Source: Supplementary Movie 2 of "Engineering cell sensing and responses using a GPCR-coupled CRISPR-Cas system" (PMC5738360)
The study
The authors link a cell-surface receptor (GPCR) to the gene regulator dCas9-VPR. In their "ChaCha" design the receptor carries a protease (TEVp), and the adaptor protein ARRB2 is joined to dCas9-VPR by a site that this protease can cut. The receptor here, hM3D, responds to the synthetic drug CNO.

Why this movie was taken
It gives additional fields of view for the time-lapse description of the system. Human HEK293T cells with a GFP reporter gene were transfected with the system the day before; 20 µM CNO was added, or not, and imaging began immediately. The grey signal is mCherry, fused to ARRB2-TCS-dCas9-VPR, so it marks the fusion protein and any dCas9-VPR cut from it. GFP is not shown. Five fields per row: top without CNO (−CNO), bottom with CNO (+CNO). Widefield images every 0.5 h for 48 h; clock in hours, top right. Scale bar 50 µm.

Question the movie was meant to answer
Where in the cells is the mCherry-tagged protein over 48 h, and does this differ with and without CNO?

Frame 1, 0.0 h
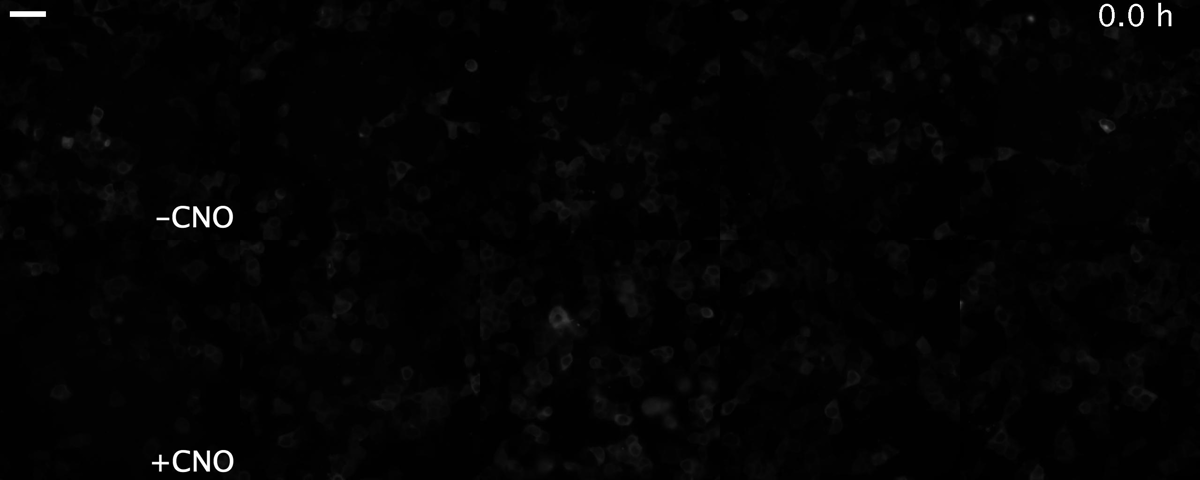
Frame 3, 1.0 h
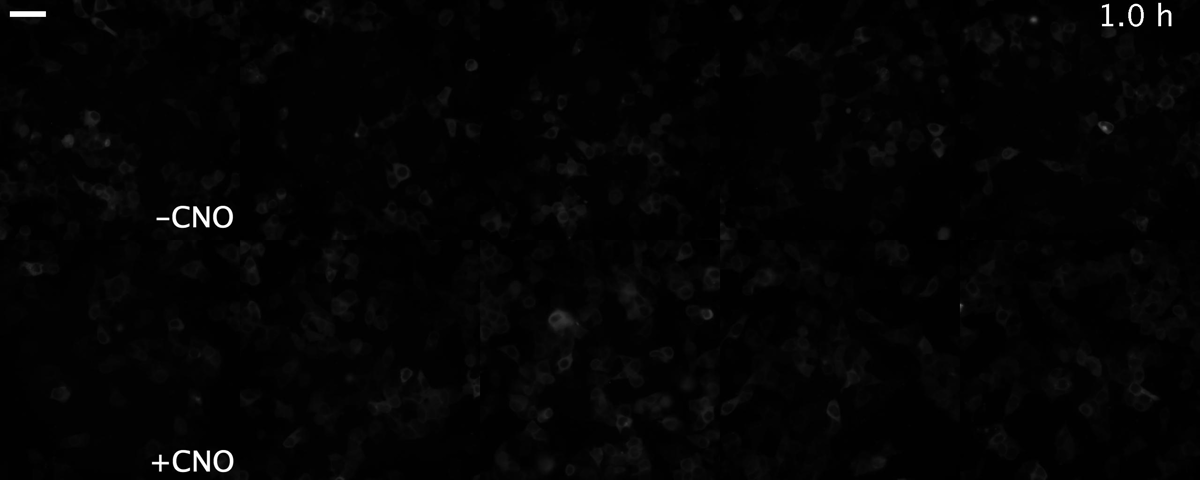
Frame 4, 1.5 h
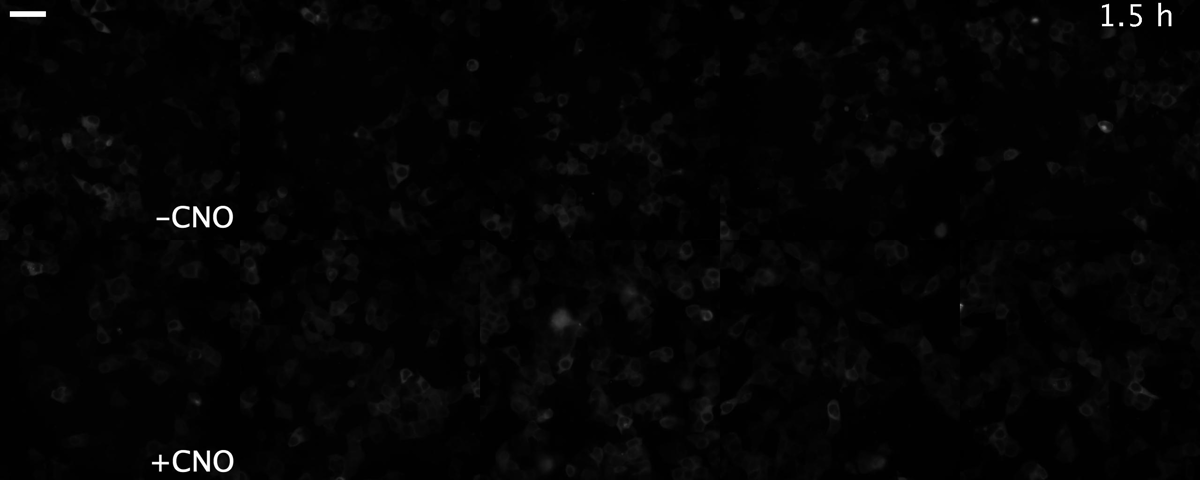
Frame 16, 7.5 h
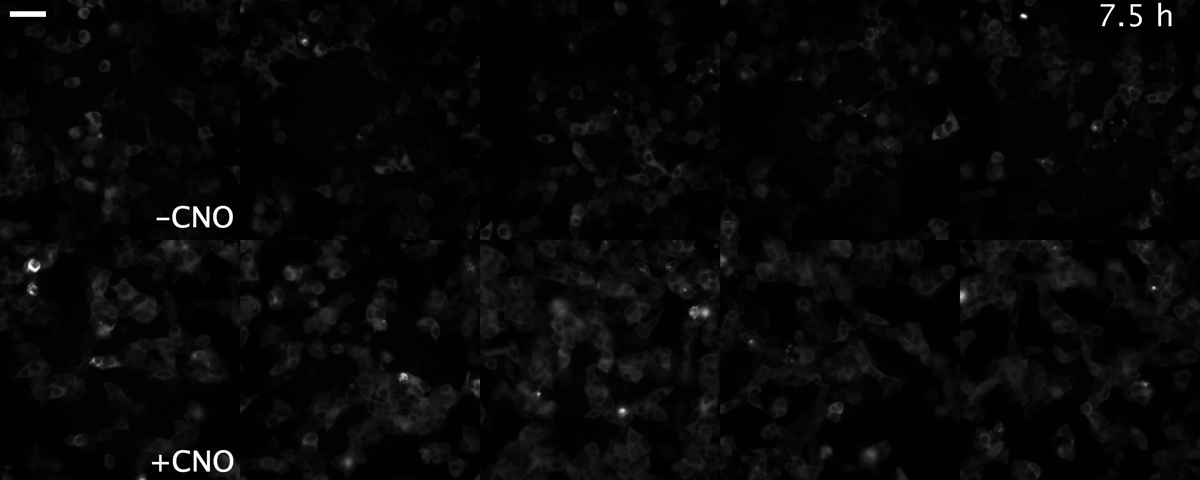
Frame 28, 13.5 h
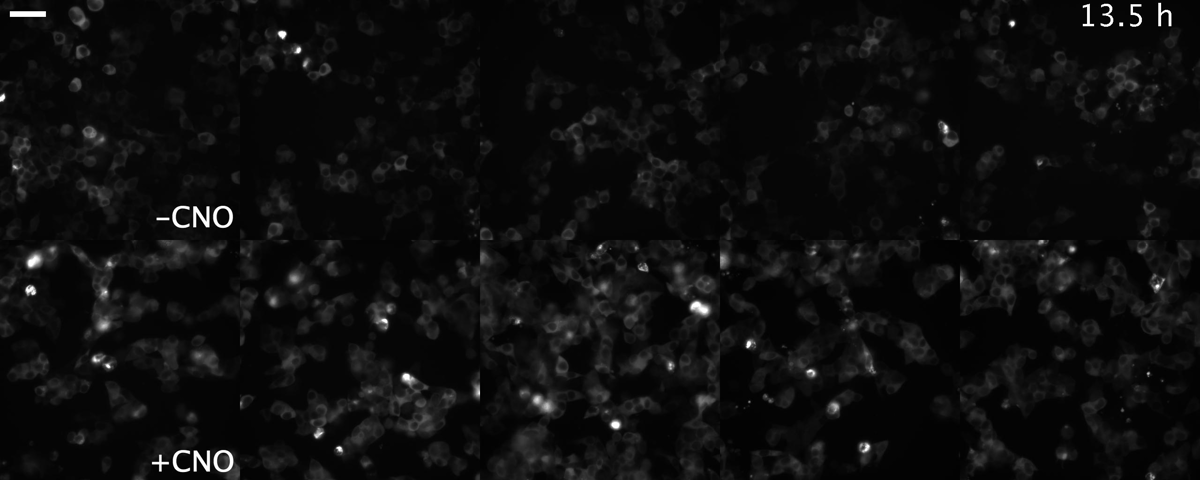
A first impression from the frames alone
CNO speeds accumulation of the mCherry-tagged fusion within hours, before reporter output is general. Seen: the rows overlap at 0 h. The +CNO cells are brighter by about 2.5-4 h and clearly lead in every field by 5.5-7.5 h, while the signal stays cytoplasmic. The design predicts cutting and relocation, not more fusion protein. Established: hM3D couples to Gq, and calcium/PKC signalling can activate viral promoters often used on plasmids; arrestin stability can also change on receptor activation. Inference: CNO may raise the supply of the actuator itself, so part of the reporter response could come from more substrate rather than more cleavage. That would form an unplanned feed-forward loop. Differences in density, illumination or transfection between wells are not fully excluded.

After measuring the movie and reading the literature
Gene-switch protein builds up faster with drug
In 5 of 5 treated fields, cells given the drug for the engineered receptor built up the fluorescent gene-switch protein faster than in all 5 untreated fields by two hours, well before the reporter gene lit up, but a difference between wells has not been ruled out as the cause.

Tests that would decide the cause are missing: replicate wells, CNO without the receptor, a promoter or mRNA control. A density-matched comparison, the nearest available, came out mixed.

What is seen: at the start, treated and untreated fields overlap in brightness and for half an hour brighten at the same pace. The treated row then accelerates. By 2 h, 5 of 5 treated fields have gained more than 5 of 5 untreated ones; by 7.5 h they have risen 2.6-4.2 fold against 1.9-2.2 fold. Among image tiles matched on starting brightness, 93 of 107 treated tiles beat the untreated median. Dark nuclei persist in both rows, although with less contrast in treated cells at 4-7.5 h. Reporter GFP appears only at 9.5-14 h. Background drift, saturation and bleed-through do not explain the lead.

What speaks against a drug effect: the treated well was denser. In Movie 1, which shares fields with this movie, confluent areas keep a 1.3-1.8 fold larger gain at 5.5 h, but show almost none at 2 h in fixed tiles, and sparser areas disagree between tile sizes. The lead there has gone by 13.5 h, and across all fields shrinks to 1.3 fold at 24 h outside bright bodies. The paper's own flow plot at one day shows little change in mCherry with CNO, though in cells selected for all three colours.

Cause is therefore inference. I put about two in three on CNO, because the rows begin at equal pace and then part. Stronger CMV-driven synthesis is the most plausible route: the fusion is on a CMV promoter, which is reported to respond to stress and ERK-CREB signalling, and hM3D couples to Gq. Longer life of the cleaved product remains open, and the slowing untreated mean would fit turnover. A well difference remains at about one in three.

The paper does not discuss the effect in the passages read. Fig. 2a and Supplementary Fig. 4 show brighter red at 24-48 h without measuring it; Fig. 1c and Supplementary Fig. 2 use another promoter.

Consequences are modest. GFP differs about twenty-fold at 24 h and does not rise with CNO when the protease is removed, so cutting is required and extra substrate is at most a contributor. A feed-forward loop is not shown. The useful message is a control: a receptor-free CNO arm and a CMV reporter in replicate, density-matched wells.

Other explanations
1. Well difference in density, transfection or its timing (about 35%). For: +CNO covers 0.91 of Movie 1's field against 0.70; density matching cuts the lead and abolishes it in one comparison; flow shows little change. Against: equal first-half-hour pace and later bend; lead persists in brightness-matched tiles.
2. Stabilisation after cleavage, by loss of ARRB2 and its export signals (about 20%). For: needs only the designed cutting; the −CNO mean rate declines (0.37 to about 0.2/h), as turnover would give. Against: simple stabilisation requires untreated cells to degrade over half of what they make, and their brighter pixels keep rising at an even pace (inference; not excluded).
3. General growth or translation boost from receptor signalling (about 10%, within the 65%). Cell thickening alone should not raise field-integrated signal (inference).
4. Display scaling, illumination, focus, saturation, GFP bleed-through or dying bodies alone: 5% or less.
5. Freed dCas9-VPR activating its own plasmid: unlikely; mCherry separates by 2 h and GFP first passes threshold at 9.5 h.
Shares are rough and mechanisms may combine.

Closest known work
Nearest opened: PMC3022783, an HEK293 normalisation study stating that the CMV promoter on control plasmids was reported up-regulated by cell stress (citing others). Same: a supposedly constant CMV plasmid responding to treatment. Differs: no GPCR, no CRISPR actuator, its own plasmid SV40-driven.
PMC4055774 (opened): ERK-MSK-CREB acts on the CMV major immediate-early promoter. Same: a possible route. Differs: virus in dendritic cells.
PMC8469586 (abstract only): CMV responds to mild hypothermia in HEK293 through its enhancer. Same: conditional CMV output. Differs: stimulus.
PMC3866124 (abstract only): Gq-coupled muscarinic receptors activate ERK5 without arrestin recruitment. Route only.
PMC5738360: source, opened.
Left as new: the early lead in actuator level in a receptor-dCas9 device. Ten title/abstract searches found no report; this does not prove absence.

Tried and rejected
Whole-field median (too coarse near black). Background as lowest 20% of pixels (0.7-level jumps in single fields; replaced). Movie 1 as a replicate (shared fields). GFP bleed-through, saturation and background drift as causes. My earlier note that −CNO GFP onset was unreliable was wrong: it misread a table that ended at 18 h; the full series rises after 20 h. Single cells were not tracked; local maxima agree in direction at 7.5 h (8.4-13.1 in −CNO, 14.4-26.8 in +CNO). 'Stays cytoplasmic': dark-centre count gave centre/ring ratios of 0.29 (−CNO) and 0.45 (+CNO) at 7.5 h and 0.38 in both at 12 h. Nuclei remain dark in detected cells of both rows, but +CNO is less contrasted at 4-7.5 h; blur or some nuclear entry could do that, and the detector selects dark centres, so it cannot measure relocation.

